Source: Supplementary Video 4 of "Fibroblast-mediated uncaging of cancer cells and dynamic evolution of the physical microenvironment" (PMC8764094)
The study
The authors embed MDA-MB-231 human breast cancer cells with or without primary normal human lung fibroblasts (NHLF) in 2 mg/mL collagen I gels, and track cell movement and changes in the gel, with or without GM6001 (20 µM), a pan-inhibitor of matrix metalloproteinases (MMPs).

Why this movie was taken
To compare cell movement with deformation of the gel itself, which the authors follow through small fluorescent debris stuck in the matrix. Four co-cultures are side by side, left to right: day 0 no drug, day 0 GM6001, day 1 no drug, day 1 GM6001 (days after embedding). Top row: fibroblast channel alone, in grey. Bottom row: the same fields merged, MDA-MB-231 green (GFP channel; the supplement calls them wild type, while the methods describe Lifeact-GFP cells), NHLF red. The collagen is not shown. Confocal time-lapse; the frame interval is not given and no clock is printed. Scale bar 100 µm.

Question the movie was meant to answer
How do the two cell types and the surrounding gel move on each day, with and without GM6001, and is tumour cell movement distinguishable from movement of the gel?

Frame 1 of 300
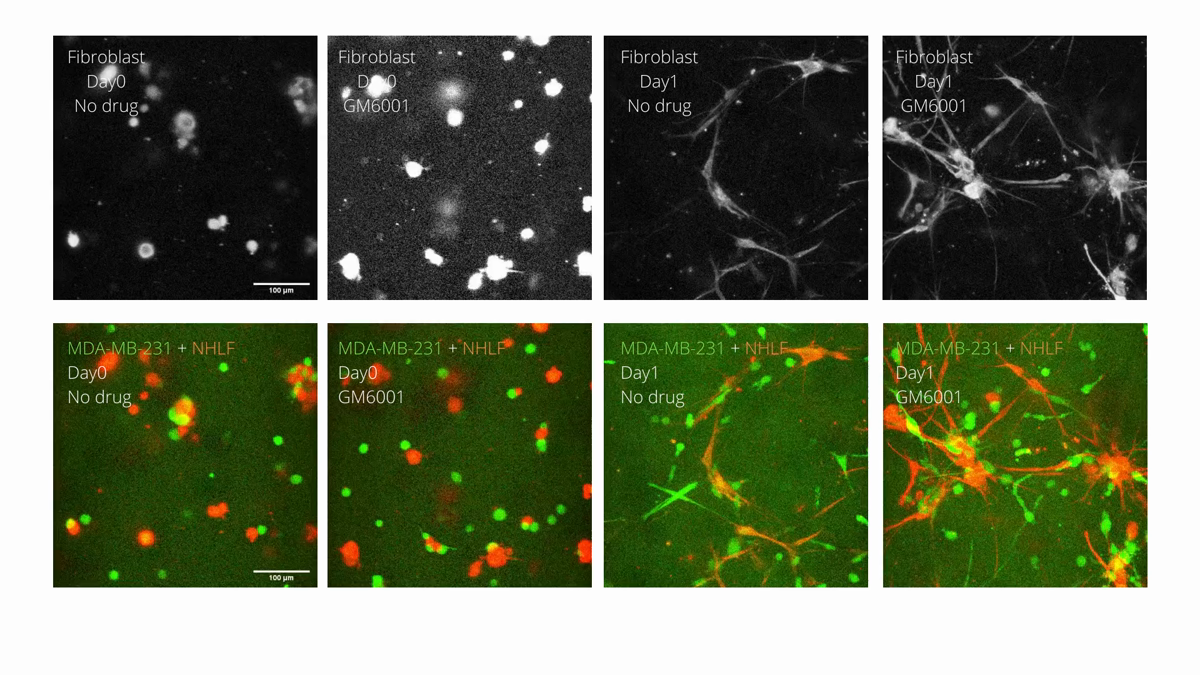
Two cell types share a soft collagen I network here. The lung fibroblasts (NHLF) are contractile: in collagen gels generally, they extend processes, grip fibrils through integrins and pull with actomyosin, which compacts and aligns the matrix. The MDA-MB-231 cells are invasive and can move by digesting collagen with MMPs or by squeezing through its pores. They can also be carried passively if fibroblasts drag the gel, so displacement alone does not prove migration. Debris lodged in the matrix gives the reference: a tumour cell that migrates should move relative to nearby specks. GM6001 tests how far either motion needs MMP activity.

On day 0 both cell types are mostly still rounded, singly or in small mixed clumps, so most have little visible grip on the collagen. A few fibroblasts in GM6001 already carry short spikes, probably first adhesive protrusions; brighter display there may make them easier to see. By day 1 the fibroblasts are long and branched in both conditions, forming an arc of spindle cells without drug and star-like clusters with radiating processes in GM6001. Spreading therefore does not strictly require the MMPs this drug blocks. Many day 1 tumour cells have elongated too, some lying along fibroblasts, while others stay round. The two fields differ in cell density, so the arc-versus-cluster contrast cannot yet be credited to the drug, and a single frame cannot show traction or movement.

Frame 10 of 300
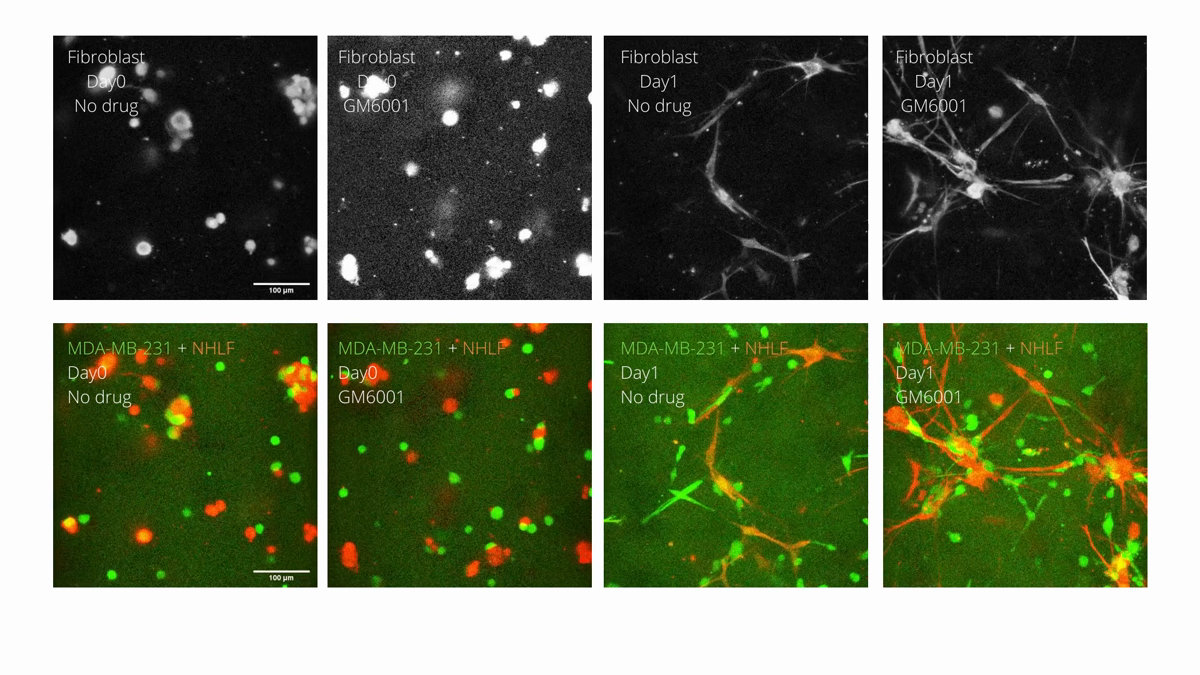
The day 0 cells are being carried along rather than migrating. Fibroblasts and tumour cells keep their neighbours, and both day 0 fields shift by about 3-4 µm in the same direction. The two day 1 fields shift together too, by 4-5 µm the other way. A motion shared by separate gels on the same day points to stage drift more than to traction, which rounded cells could hardly spread so evenly. Some day 0 cells also sharpen or fade, so cells are moving in depth relative to the focal plane. The spikes on one GM6001 fibroblast become less visible as its body seems to shrink, so retraction cannot be separated from focus change.

On day 1 the fibroblast arc and star-shaped clusters keep their main connections. Beside the untreated arc, however, one of two crossed, elongated tumour cells draws in both ends, from roughly 140 to 100 µm, while the other stays long. That is probably actomyosin-driven retraction, because the neighbouring arc only shares the small drift. Several fine fibroblast processes, and a fibroblast left of the GM6001 clusters, fade in place, probably by leaving focus. No gel contraction is yet clear.

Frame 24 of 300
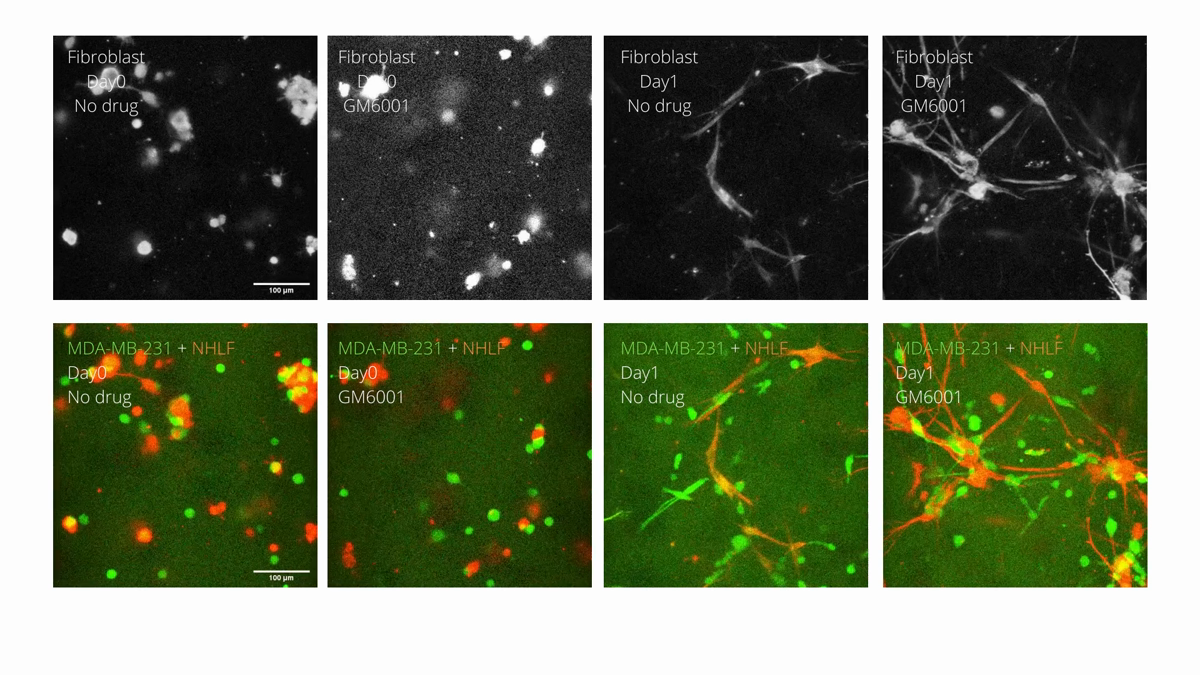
On day 0, fibroblasts are starting to put out adhesive protrusions with or without the MMP inhibitor, although most still have rounded bodies. Without drug, short spikes now ring a fibroblast that has come into view over a tumour cell near the right clump. In GM6001, two fibroblasts near the lower right carry fine spikes, so probing the collagen probably does not need the blocked MMPs at this stage. Several other GM6001 fibroblasts and tumour cells fade almost in place while neighbours brighten, so the cells are moving in depth together. Because this coincides with the first protrusions, early compaction of the gel is one candidate, alongside settling and focus drift. The overlapping pair may likewise be stacked in depth, without having made new contact.

On day 1, the fibroblast arc and star-shaped clusters keep their layout. Beside the untreated arc, the shorter of the crossed tumour cells goes on pulling in its ends and thickens, so it is retracting rather than merely leaving focus. Below the arc, a rounder tumour cell stretches into a spindle. Both change shape while the arc and nearby debris shift only a few micrometres together.

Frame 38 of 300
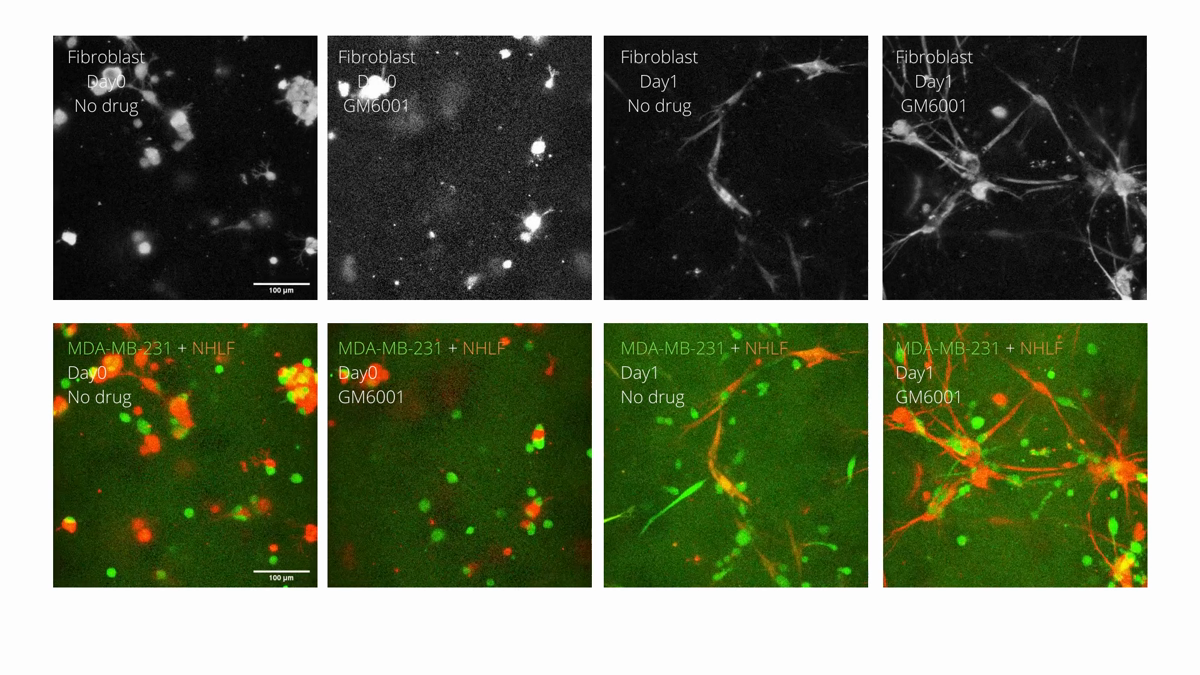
Day 0 fibroblasts are moving from spiky probing to real spreading, with or without GM6001. Without drug, the spiked fibroblast over a tumour cell sends longer, branched processes to one side, and a dim neighbour among the lower tumour cells comes to show a tapering extension. In GM6001, the lower-right fibroblast becomes star-shaped with radiating spikes, and one near the upper right gains a thin, bent process. These processes probably grow by actin-driven protrusion and integrin adhesion through existing pores, which need not involve collagen digestion. Nearby tumour cells stay mostly round and move little within the plane, so this early grip is not visibly hauling them sideways. Other GM6001 cells keep fading in place, again a shift in depth.

On day 1 without drug, one of the crossed tumour cells finishes retracting: its last arm pulls in and it becomes a compact, blunt body against the other cell, then starts to dim. The other remains a slender spindle beside a nearly still arc. Below the arc, the newly elongated tumour cell creeps several micrometres further than the debris. The drug-treated fibroblast network keeps its layout, so no gel compaction within the plane is evident.

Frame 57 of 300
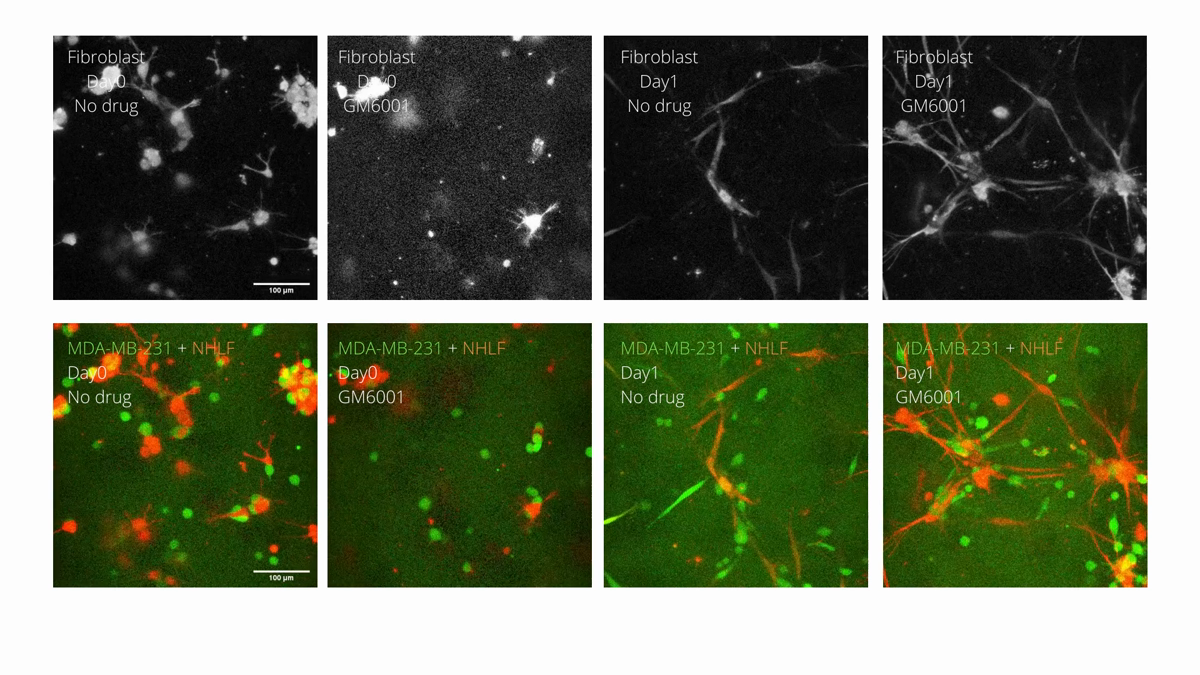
On day 0 without drug, fibroblast spreading is now field-wide. The fibroblast near the right clump replaces short spikes with forked processes tens of micrometres long, and the tapered cell below it and its partner sharpen and carry longer spikes. A rounded pair at lower left sprouts fine spikes, while the upper clump sends out a forked arm. Because these processes lengthen while the cell bodies stay nearly in place, they are probably being built by actin-driven protrusion and held by new adhesions to collagen; focus may add to the apparent growth. Most nearby tumour cells remain round and largely keep their positions, so the new grip is not yet visibly dragging them.

With GM6001, the star-shaped fibroblast also extends its processes, but its upper neighbour dims and turns grainy, and others fade. With so few cells in focus, slower spreading cannot be attributed to MMP inhibition.

On day 1, both fibroblast networks hold their layout as individual processes sharpen or fade. The untreated spindle tumour cell starts to draw in its rear, shortening to about 110 µm, while its arc-facing end stays put. Gel drag would move both ends, so this is the cell's own contraction.

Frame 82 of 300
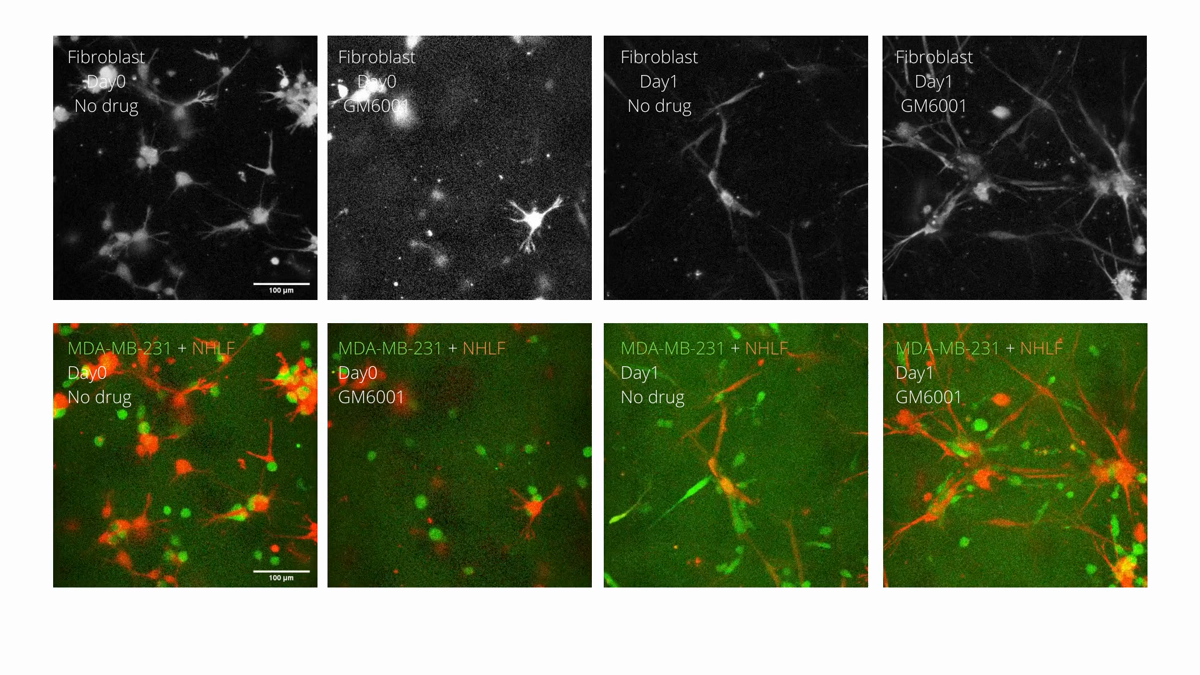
On day 0 without drug, the fibroblasts are turning from cells that probe the matrix into cells anchored in several directions. The upper clump's arm reaches further out and ends in several fine fingers, the lower-left group becomes star-shaped, and the central round cell acquires tapered processes. Progressive branching from nearly fixed bodies fits continued actin-driven protrusion, though sharper focus exaggerates it. Such cells could now pull on collagen, but no shared inward motion appears. The tumour cell under the bent fibroblast changes from elongated to a bright sphere, possibly rounding for mitosis.

With GM6001, the star-shaped fibroblast also lengthens its arms, so this extension does not require the blocked MMPs. Its upper neighbour and adjoining tumour cells vanish as other cells appear, which fits continued depth drift.

On day 1 without drug, tumour cells are moving relative to the gel. The spindle shortens from about 110 to 75 µm with its arc-facing end fixed, and tumour cells below the arc elongate and shift tens of micrometres up a fibroblast strand, while debris barely moves. A cell entering at the left edge extends a long process toward the arc; it carries fibroblast as well as tumour signal, so its identity is uncertain. The drug-treated clusters keep their spacing.

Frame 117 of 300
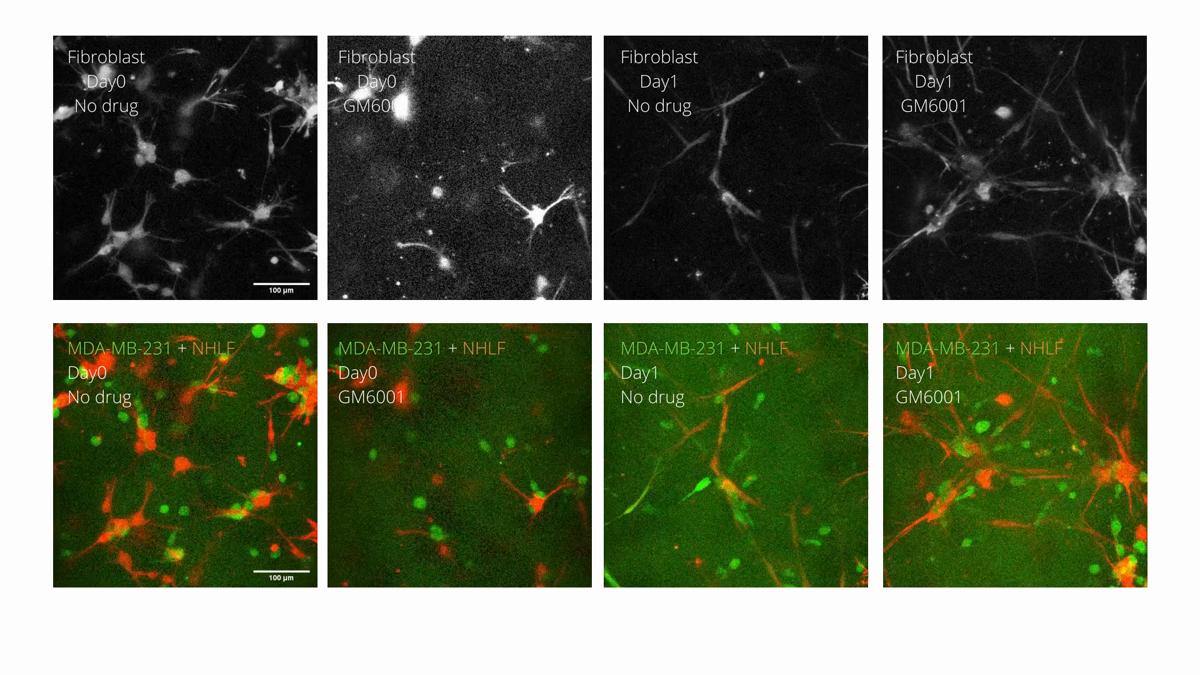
On day 0 without drug, a tumour cell divides beside a polarising fibroblast. The rounded cell under the bent fibroblast stretches and pinches near frame 92, forms two bodies by about frame 104, and the daughters then move some 30 µm apart. The fibroblast above loses its side foot and straightens into a thin spindle, its swollen body now further up toward the right clump, which suggests lost adhesions and movement of the body along its own process. The lower-left group lengthens its arms.

With GM6001, the star-shaped fibroblast loses its lower arms while two upper ones lengthen and branch, so polarised extension does not need the blocked MMPs. A tumour cell beside the fibroblast with the curved process turns abruptly from round to lobed near frame 110, by division or blebbing. Few cells now enter or leave focus, so the early depth shift has nearly stopped.

On day 1 without drug, the spindle tumour cell shortens to about 60 µm by tail retraction without net advance. The left-edge cell carrying both signals crawls inward, its rear advancing about 35 µm while nearby debris stays within a few micrometres. The drug-treated clusters keep their spacing.

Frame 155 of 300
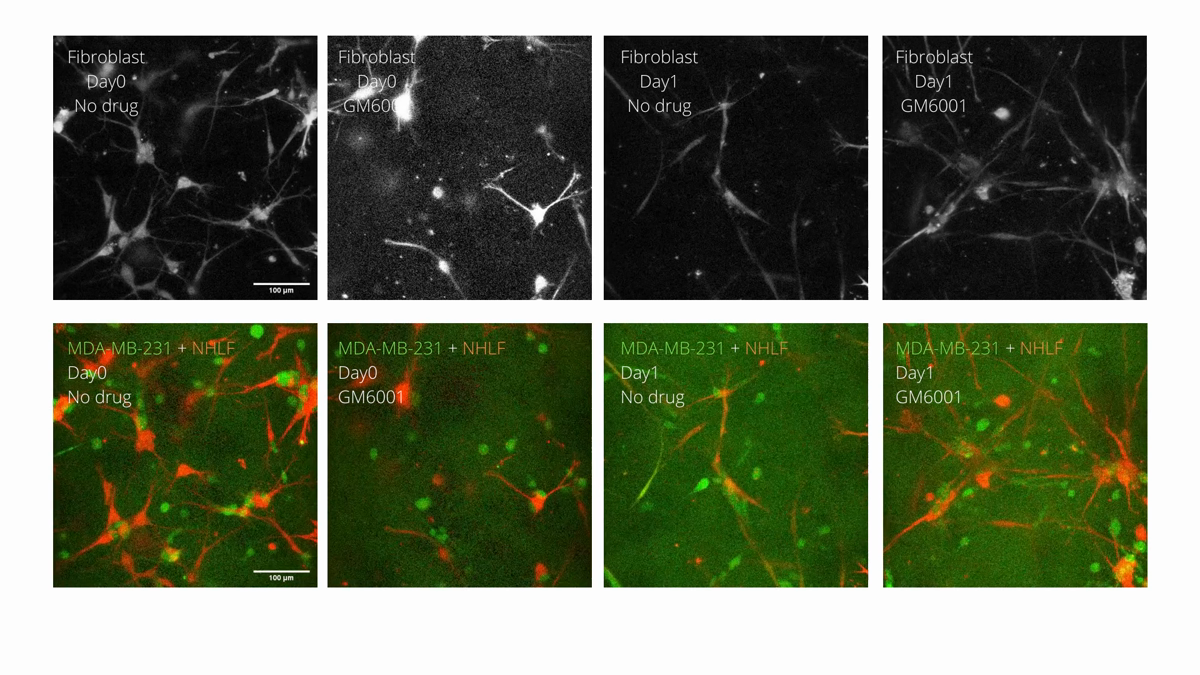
On day 0, the fibroblasts are turning stubby grips into long, thin processes, with or without GM6001. Without drug, the lower-left group and the star-shaped fibroblast by the lower-right tumour cells lengthen and slim their arms, while the central cell narrows to a smaller, pointed body. Near the top, a fibroblast leaves the right clump: it sends a process toward the fingers of the upper clump's arm, and its body follows by about 20 µm. At the lower left, a small fibroblast body also slides along its upward process. Neighbouring cells do not move with either, so active migration is likelier than gel drag.

With GM6001, the star-shaped fibroblast's left arm reaches out and forks while its body barely moves, and the curved process of the lower-left cell straightens and lengthens.

On day 1 without drug, the former spindle tumour cell is now a compact teardrop, completing its tail retraction without clear advance. Two other cells do advance: the left-edge cell carrying both signals moves about 35 µm, and a purely tumour-labelled cell at lower right moves about 20 µm sideways. Nearby debris moves only a few micrometres, so this is migration. The arc's upper end thins to a small hub with fine branches. The drug-treated clusters hold their spacing.

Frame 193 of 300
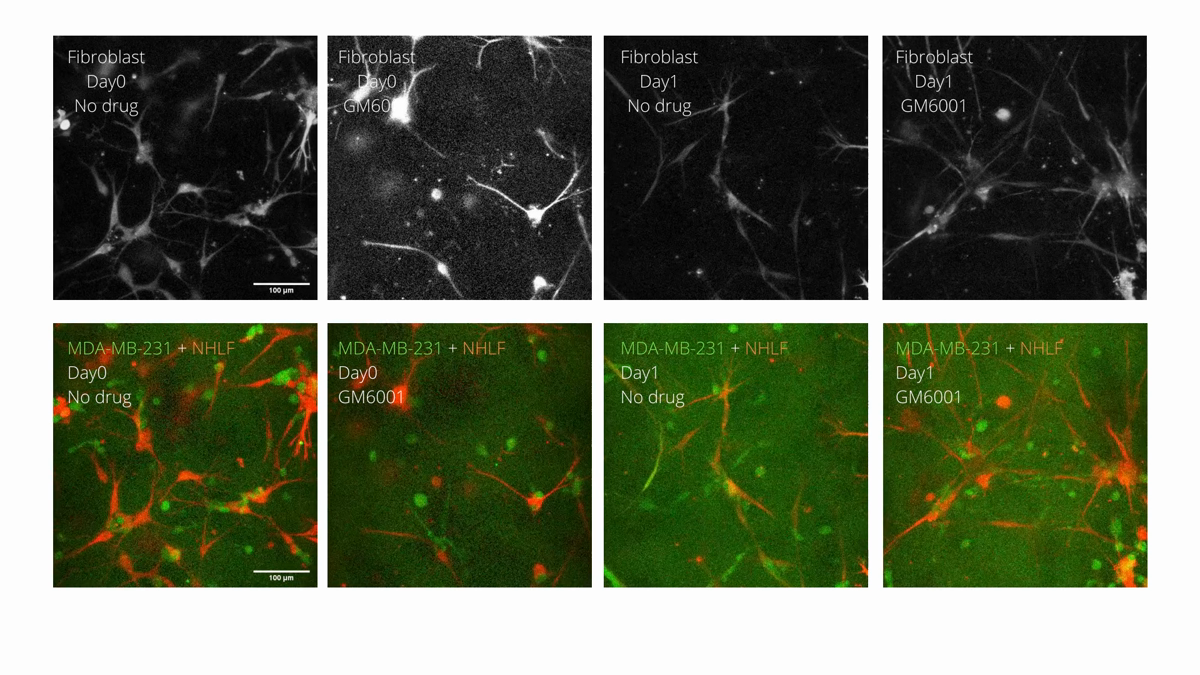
On day 0, fibroblasts are now travelling as well as spreading. Without drug, the right clump sends a fan of long, nearly parallel fingers along its lower side. At the lower left, a small fibroblast slides off the group's upper arm along its own process, its body moving about 35 µm as the arm behind it sprouts a new fork. Neighbours do not follow, which argues against gel drag; actomyosin probably drives the body along an anchored process. Near the top, a large round tumour cell abruptly turns lobed at about frame 161 and lies as two adjoining bodies by frame 180, most likely a division.

With GM6001, the star-shaped fibroblast's left arm straightens and reaches further, and the lower-left cell's process extends. The lobed tumour cell beside that cell sends out a long, thin process past a round neighbour, so tumour cells too can elongate under MMP inhibition.

On day 1 without drug, the teardrop tumour cell backs about 35 µm away from the arc and dims, a reversal that its neighbours do not share. The left-edge cell carrying both signals moves about another 30 µm, and the lower-right tumour cell reaches a fibroblast strand. The drug-treated clusters hold their spacing.

